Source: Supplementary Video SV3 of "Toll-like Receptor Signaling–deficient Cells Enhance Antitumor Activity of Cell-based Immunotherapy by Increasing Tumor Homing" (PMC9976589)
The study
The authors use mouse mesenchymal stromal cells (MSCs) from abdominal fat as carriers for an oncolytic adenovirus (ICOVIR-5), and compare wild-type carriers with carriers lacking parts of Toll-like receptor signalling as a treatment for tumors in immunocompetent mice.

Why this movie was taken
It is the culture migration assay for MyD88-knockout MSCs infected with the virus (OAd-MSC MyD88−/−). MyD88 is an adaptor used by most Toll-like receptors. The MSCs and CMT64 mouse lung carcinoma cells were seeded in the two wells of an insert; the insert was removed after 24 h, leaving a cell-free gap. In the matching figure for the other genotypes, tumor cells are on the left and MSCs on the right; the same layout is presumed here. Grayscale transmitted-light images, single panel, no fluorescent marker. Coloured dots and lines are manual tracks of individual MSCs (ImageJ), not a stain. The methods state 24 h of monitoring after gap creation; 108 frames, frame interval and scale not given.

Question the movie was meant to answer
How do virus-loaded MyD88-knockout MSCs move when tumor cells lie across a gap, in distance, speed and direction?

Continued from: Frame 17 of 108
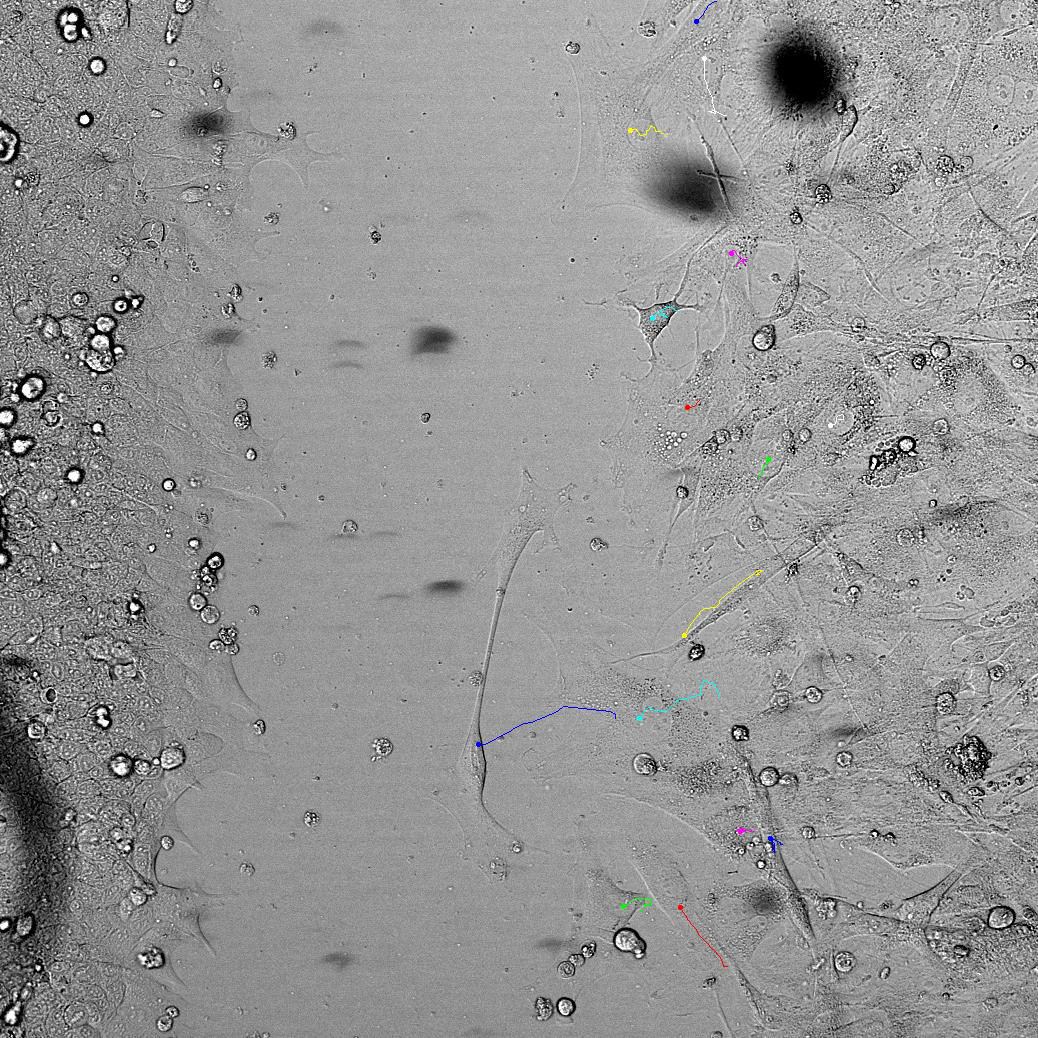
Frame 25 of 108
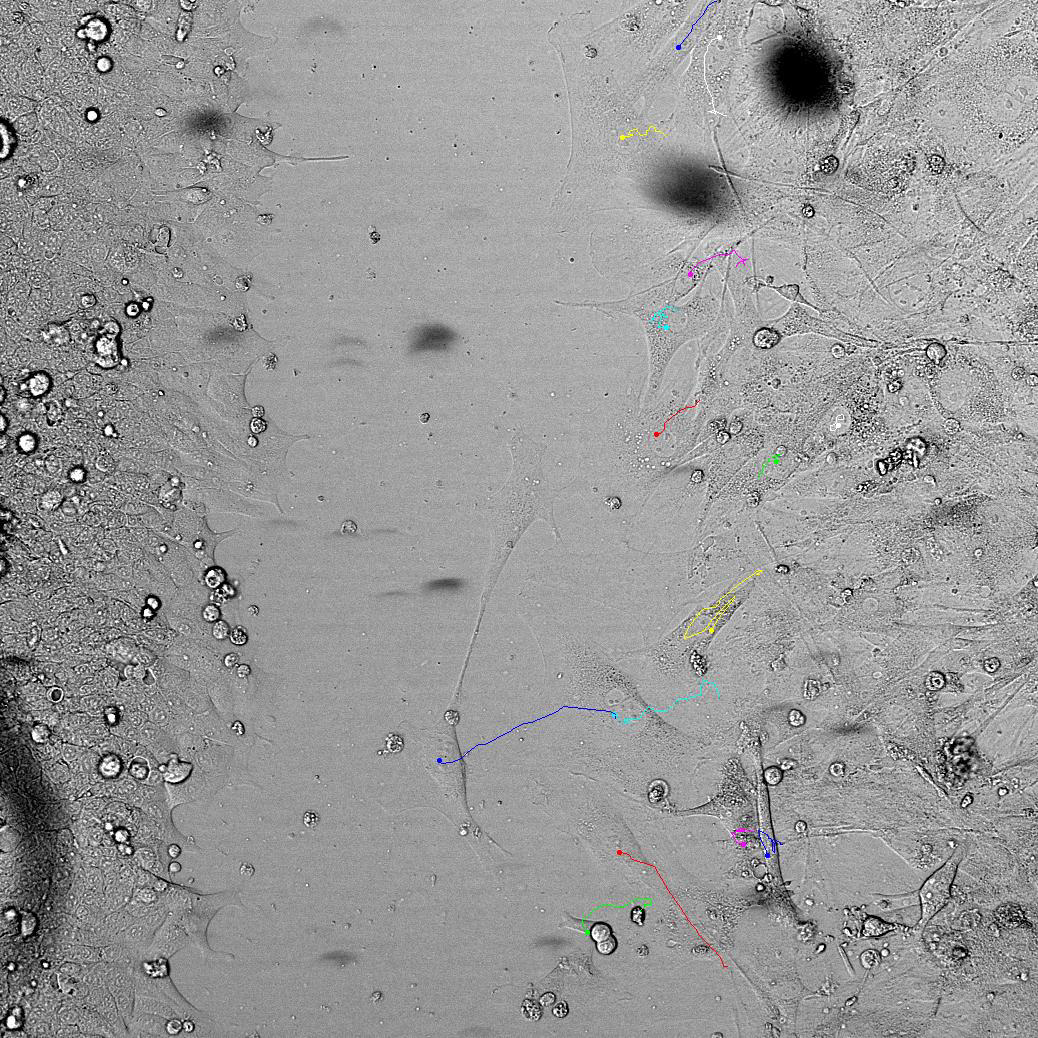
The MSCs are now diverging: some gain ground in bursts, while others reverse or re-anchor. The leading cell's nucleus still creeps toward the tumor, but most of that advance comes early and then slows. Its broad upper lobe lags far behind on an ever finer thread, probably held by adhesions resisting the nuclear region's pull. A lower front MSC similarly makes a rapid oblique run, then nearly stops.

The spindle MSC withdraws its long process, shortens and thickens, backs away, then partly returns. Its front probably lost adhesion and re-formed, so its earlier sliding was not committed crossing. The contracted, many-armed cell flattens again, exposing its nucleus and lengthening a gapward arm with little net travel; its contraction was reversible, not death.

Two more front MSCs step gapward, but others retreat or turn. Deeper in the layer, an elongated cell collapses into a ragged, blebbed body, probably further loss. Carcinoma protrusions remodel locally, one narrowing to a thin spike, and the sheet as a whole slows, gaining only about 2% of the gap.

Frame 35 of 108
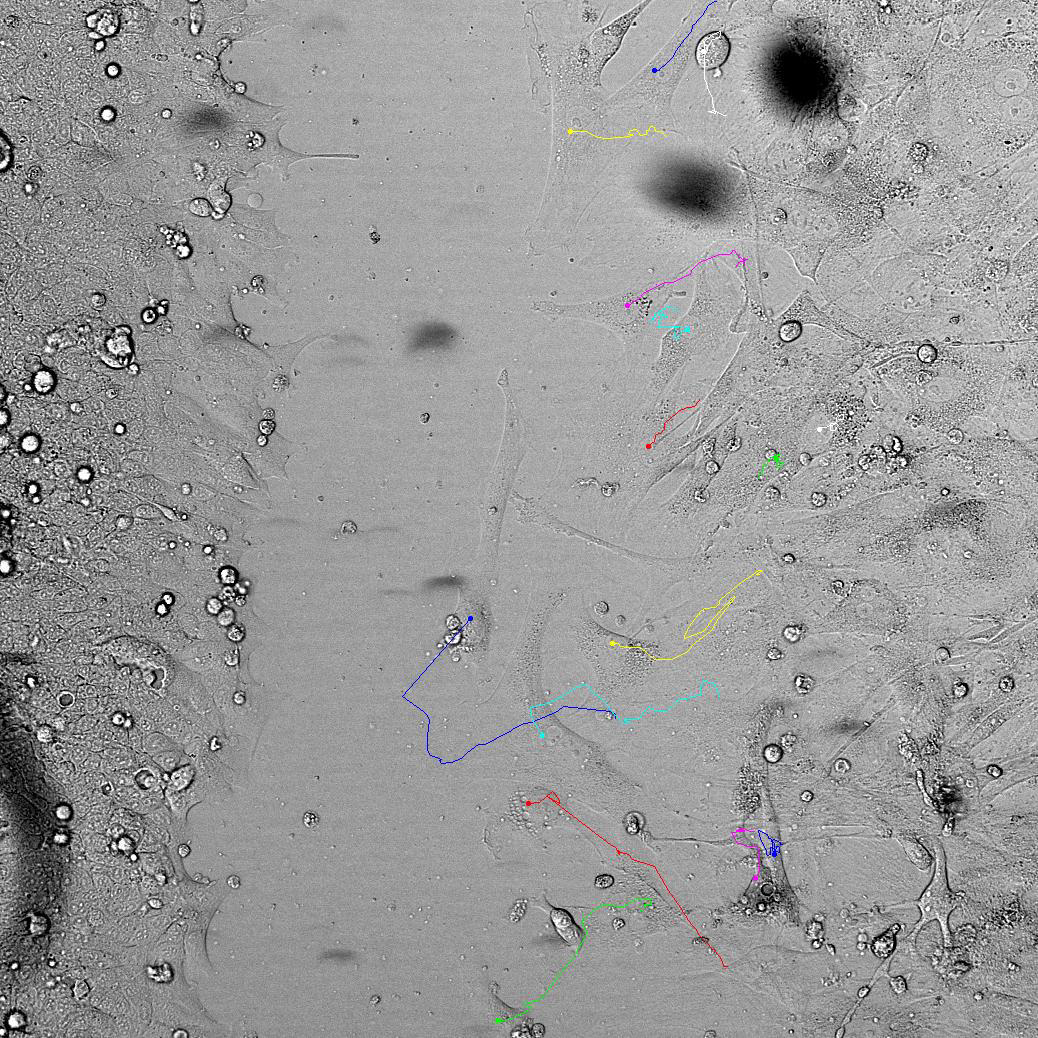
The leading MSC loses its advance: its adhesions set its course as much as any front does. Its nucleus first edges closer to the tumor and turns along the gap; its lower tail then disappears, and a few frames later the cell body jumps back toward its own upper lobe, carrying attached rounded bodies. Probably that tail let go and tension stored in the stretched link pulled the body toward the better-anchored lobe. A tumor gradient alone would not predict this reversal.

The spindle MSC, by contrast, recovers from its retreat, spreads a broad granular front and curves into the gap. Two lower front cells advance in bursts, then slow; one bends into a band along the gap, trailing a tail. Higher up, one MSC slides past the stalled many-armed cell, so the gapward arm I assigned to that cell may be its neighbour's.

A marked MSC behind the margin draws in its flat body over two or three frames and becomes a smooth sphere at the end; mitotic rounding is likely, though detachment would look similar. The carcinoma sheet creeps forward by only about 3% of the gap, so the fastest crossing is by individual MSCs.

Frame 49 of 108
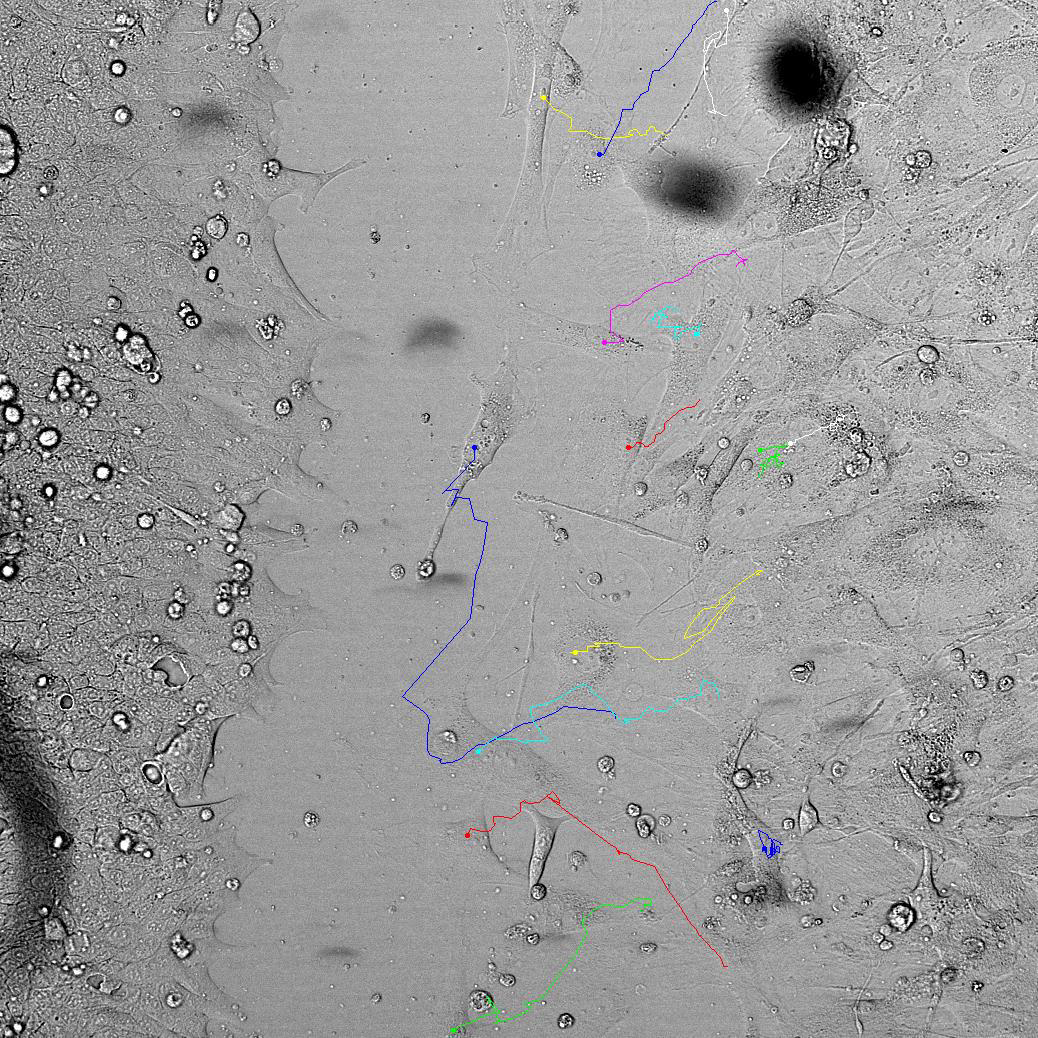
The leading MSC has reversed its polarity and now travels along the gap instead of across it. Its nucleus runs quickly into the old upper lobe, hesitates and backtracks, then moves on. Meanwhile the drawn-out cell gathers into a granular body, and its former front becomes a narrow tail ending in rounded bodies. This supports the idea that the better-anchored lobe won, with myosin drawing the cell toward it. The large path gained little distance toward the tumor.

The smoothly rounded MSC behind the margin divides. A furrow pinches the sphere into two equal halves within a frame, the daughters part, each stretches into a spindle, and both flatten again; the track follows only one of them. Virus loading and loss of MyD88 therefore do not stop every carrier from completing mitosis.

Three lower front MSCs and the spindle cell keep edging gapward, while a higher one turns along the gap and the many-armed cell stays stalled. An oval cell in the lower gap also polarizes, with a fan-shaped front and a tail.

The carcinoma closes faster: broad lamellae advance along its middle margin, and the thin spike widens into a branched sheet. MSC migration alone cannot account for closure.

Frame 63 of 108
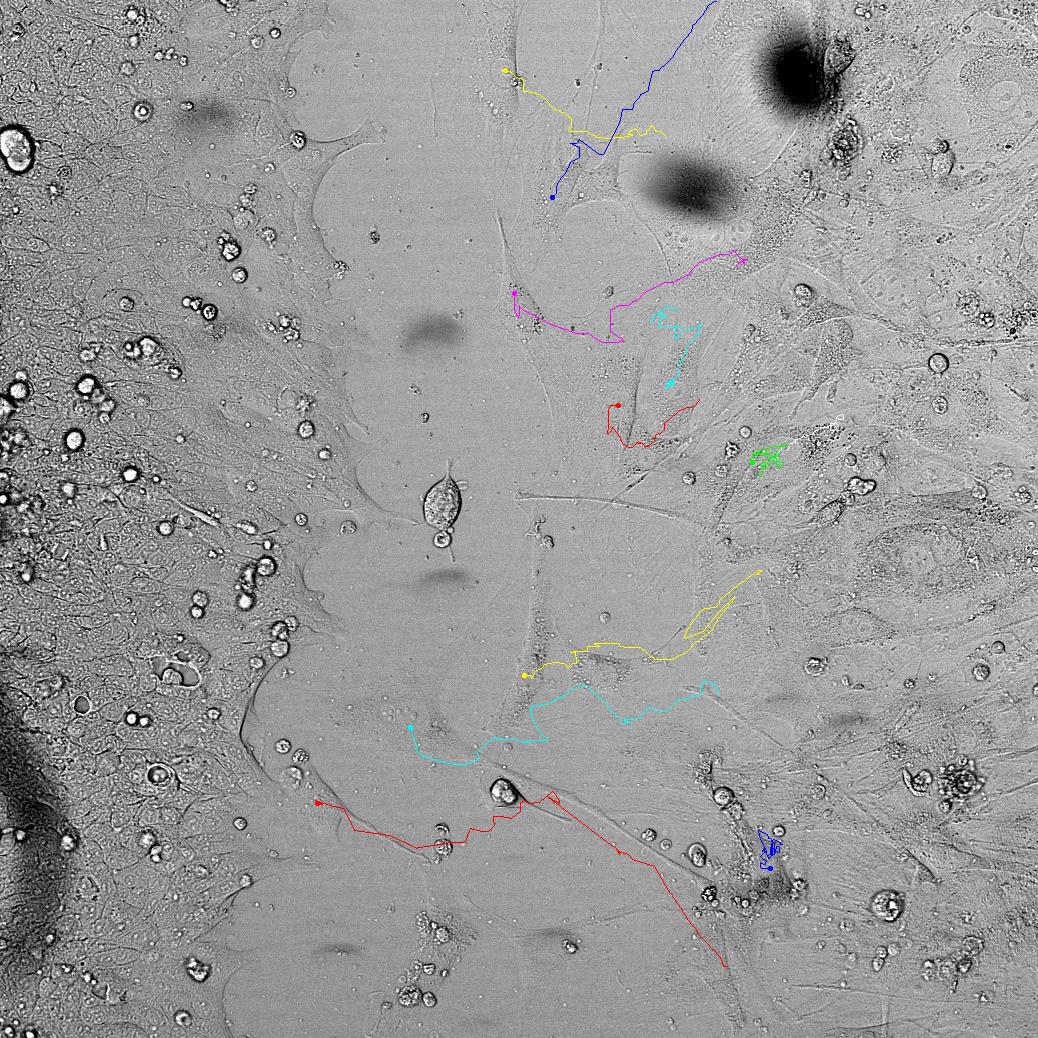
One MSC now reaches the carcinoma margin, while the former leader loses its grip on the substrate. A lower front MSC creeps at first, then covers about a fifth of the original gap in five frames and nearly stops beside the tumor edge, stretched into an oblique band. Tumor contact may have halted its front, but one arrival does not establish chemotaxis.

The old leader retracts within a few frames into an oval, then a blebbed sphere, slips back along the gap before drifting gapward, and finally regrows fine processes at both ends. Losing adhesion at the supposedly better-anchored lobe shows that anchorage was temporary. No furrow or daughters appear, unlike the MSC that divided; some stress could explain the rounding, but its renewed processes argue against completed death. Its track ends after rounding, so this later movement is not counted.

Several other MSCs keep advancing; one higher cell makes a burst and then turns along the gap, while the many-armed cell curves back. The oval MSC with a fan-shaped front contracts into a bright rounded body.

The carcinoma's middle margin advances further and one slender process reaches the old leader, so closure comes from both sides. Lower down, its edge is drawn into one large smooth bay, probably under tension.

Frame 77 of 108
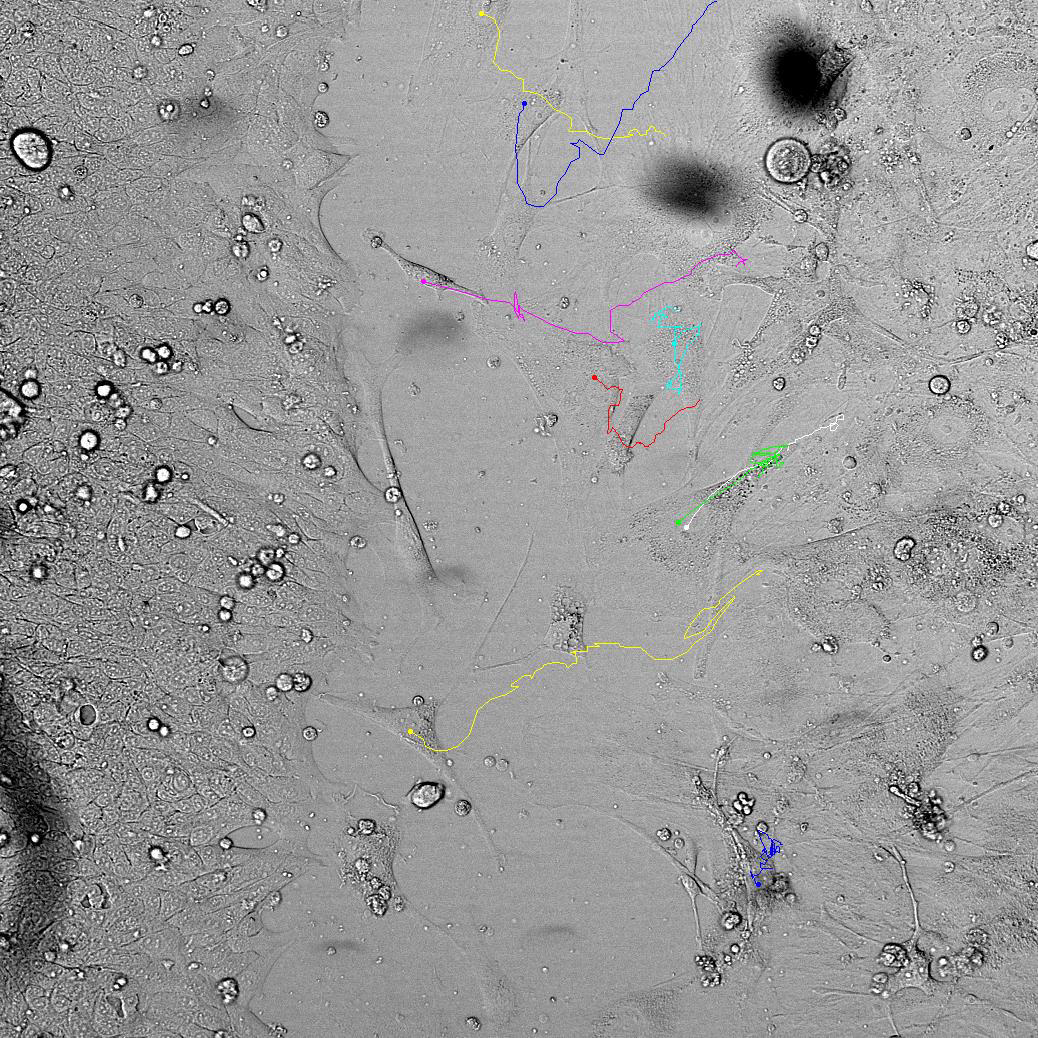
Several virus carriers now engage the tumor edge. The first MSC to arrive and a second front cell both move into the recently formed carcinoma bay, and their tracks then stop, probably because they become hard to tell from the tumor cells. The bay is filled by the end, by arriving MSCs, advancing carcinoma or both. The spindle MSC follows steadily, its pointed front reaching toward the margin and a long tail trailing behind.

The former leader re-spreads from an oval into a long, thin spindle against the tumor edge, so its rounding was reversible. The oval cell that had contracted also re-extends processes, then rounds up again. A higher MSC jitters in place, then contracts into a slim body and bursts gapward. A granule-ringed cell from behind the margin runs late toward the gap behind a broad fan; the marker of a long-stalled neighbour leaves with it, so that marker probably switched cells.

Two upper cells instead travel along the gap, one doubling back, so there is still no uniform attraction. Deeper in the layer, flat MSCs retract into cord-like processes and blebbed clusters, a sign of stress or death whose cause the movie does not report.

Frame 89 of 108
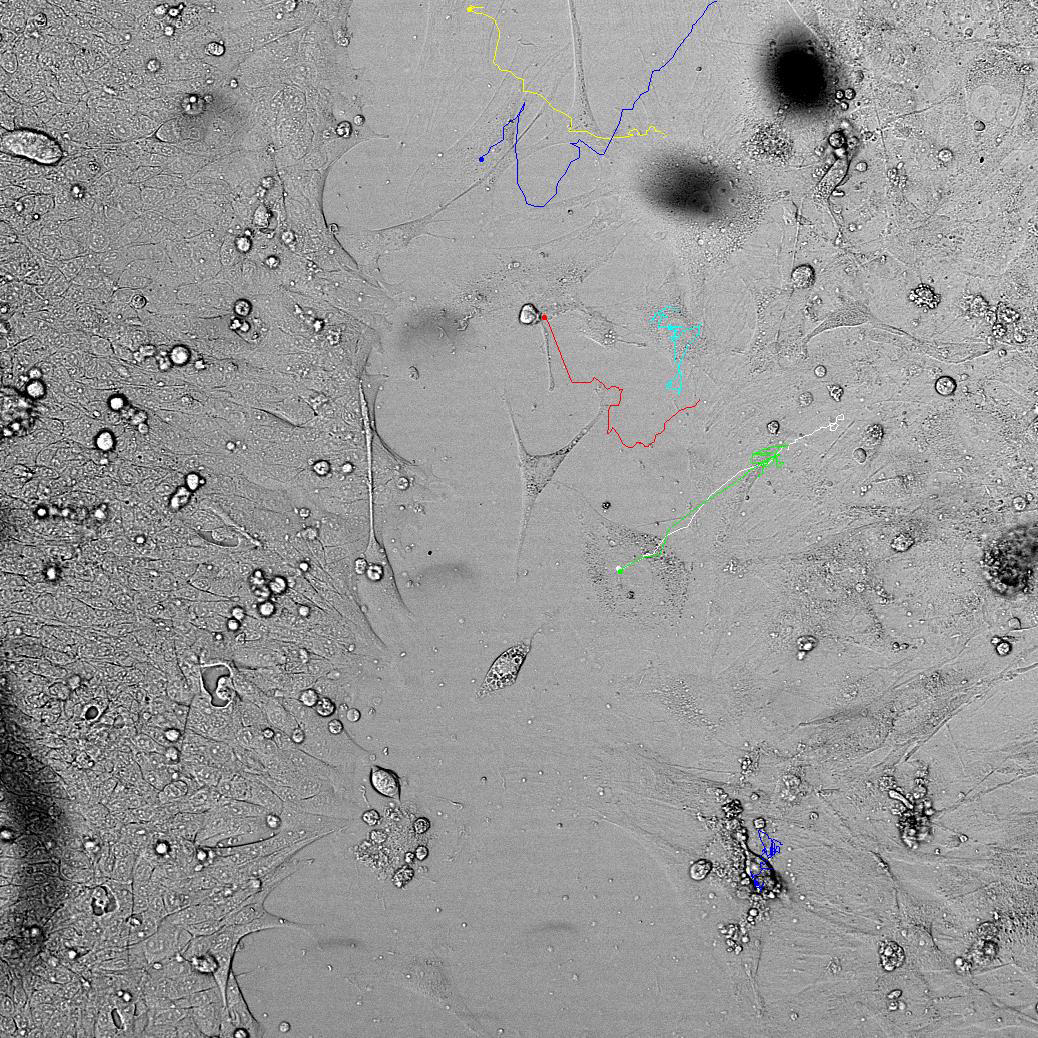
More virus carriers now complete the crossing, each merging with the tumor edge rather than stopping short of it. The upper MSC that had burst gapward covers the remaining ground as a slim spindle. The spindle MSC moves steadily up to and into the carcinoma margin. Both tracks then end, so contact is visible but delivery of virus is not. The former leader stays stretched along the tumor margin.

Behind them, the granular fan-shaped MSC runs quickly, then slows as it spreads, still carrying two markers. An unmarked MSC in mid-gap opens into a three-armed shape, and a granular one tightens into a spindle while edging tumorward. The rounded former oval cell begins to elongate again. The upper cell that had doubled back turns gapward again, while its neighbour barely moves; direction remains individual.

Carriers are lost even as others arrive. A large smooth sphere at the top of the MSC layer turns into a granular cluster, and deeper in the layer a broad flat MSC pulls in, balloons into a sphere within about six frames and then turns granular; both suggest rupture. A granular carrier lying just short of the tumor breaks up into a blebbed cluster and stops. The stalled lower carrier contracts into a small body among blebs.

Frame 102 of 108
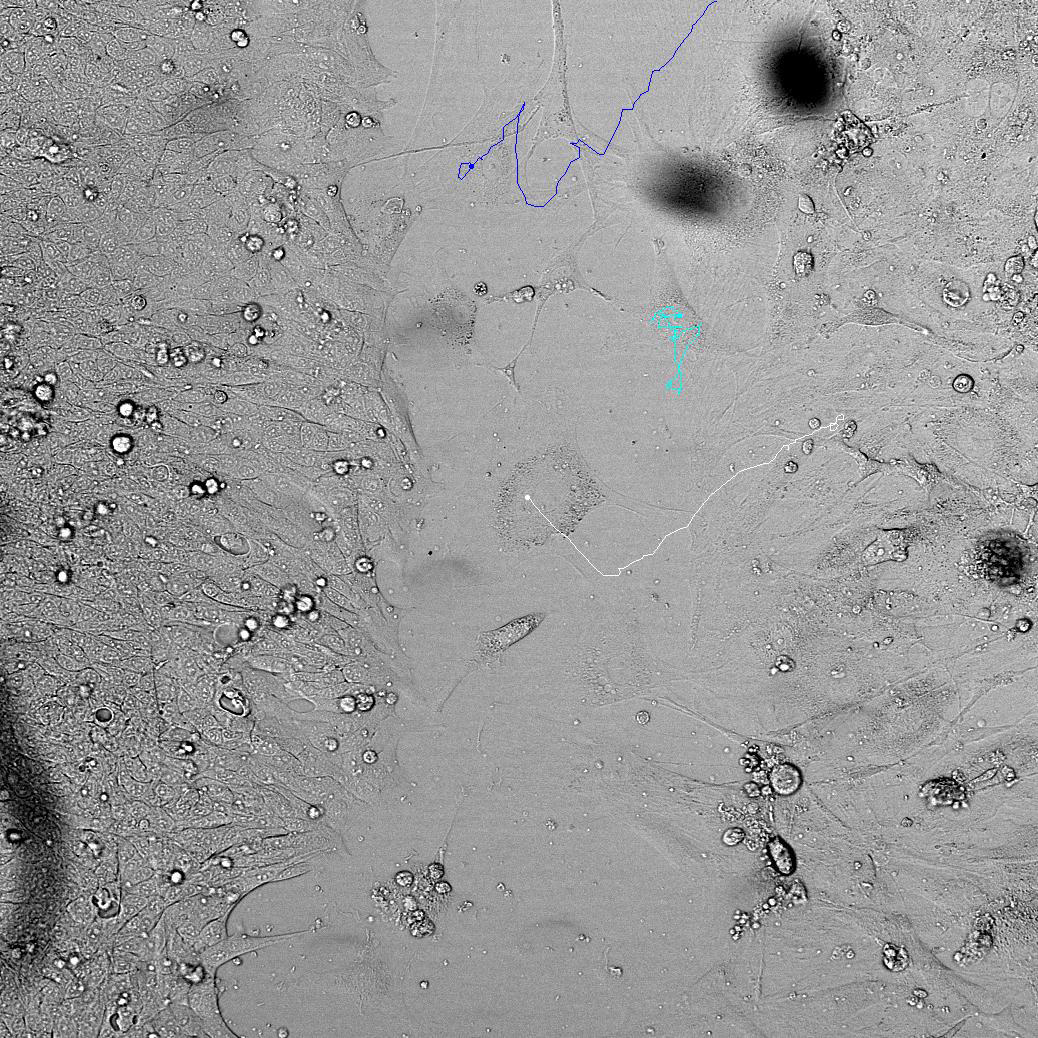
The granular fan-shaped MSC moves well out into the open gap and shows how unevenly these carriers travel. It first creeps, then turns obliquely toward the tumor, makes a short run and slows again, covering roughly a third of the remaining opening. It ends as a wide disc with granules ringing its nucleus and a fine tail still reaching back, so adhesion at the rear probably sets its pace. Both track markers ride on this cell until one ends, so its run is counted twice.

The unmarked three-armed MSC gains more: it draws into a band, runs along the gap and tumorward, and spreads again near the upper carcinoma margin. The former oval cell flattens and joins the lower tumor edge, a second rounding that proves reversible. Others gain little: the granular spindle stretches, then shortens around a long process toward the tumor; the upper MSC makes a small loop; the higher stalled cell stays put. Another mid-gap MSC thins into beaded, branching arms, probably retracting.

The former leader shortens abruptly and becomes indistinguishable from the carcinoma margin, which now barely advances overall and is drawn back into deep arcs along its lower part.

A smooth oval body persists in the lower carrier's blebbed cluster, and a granular neighbour beside it rounds into a sphere, from injury, detachment or mitosis.

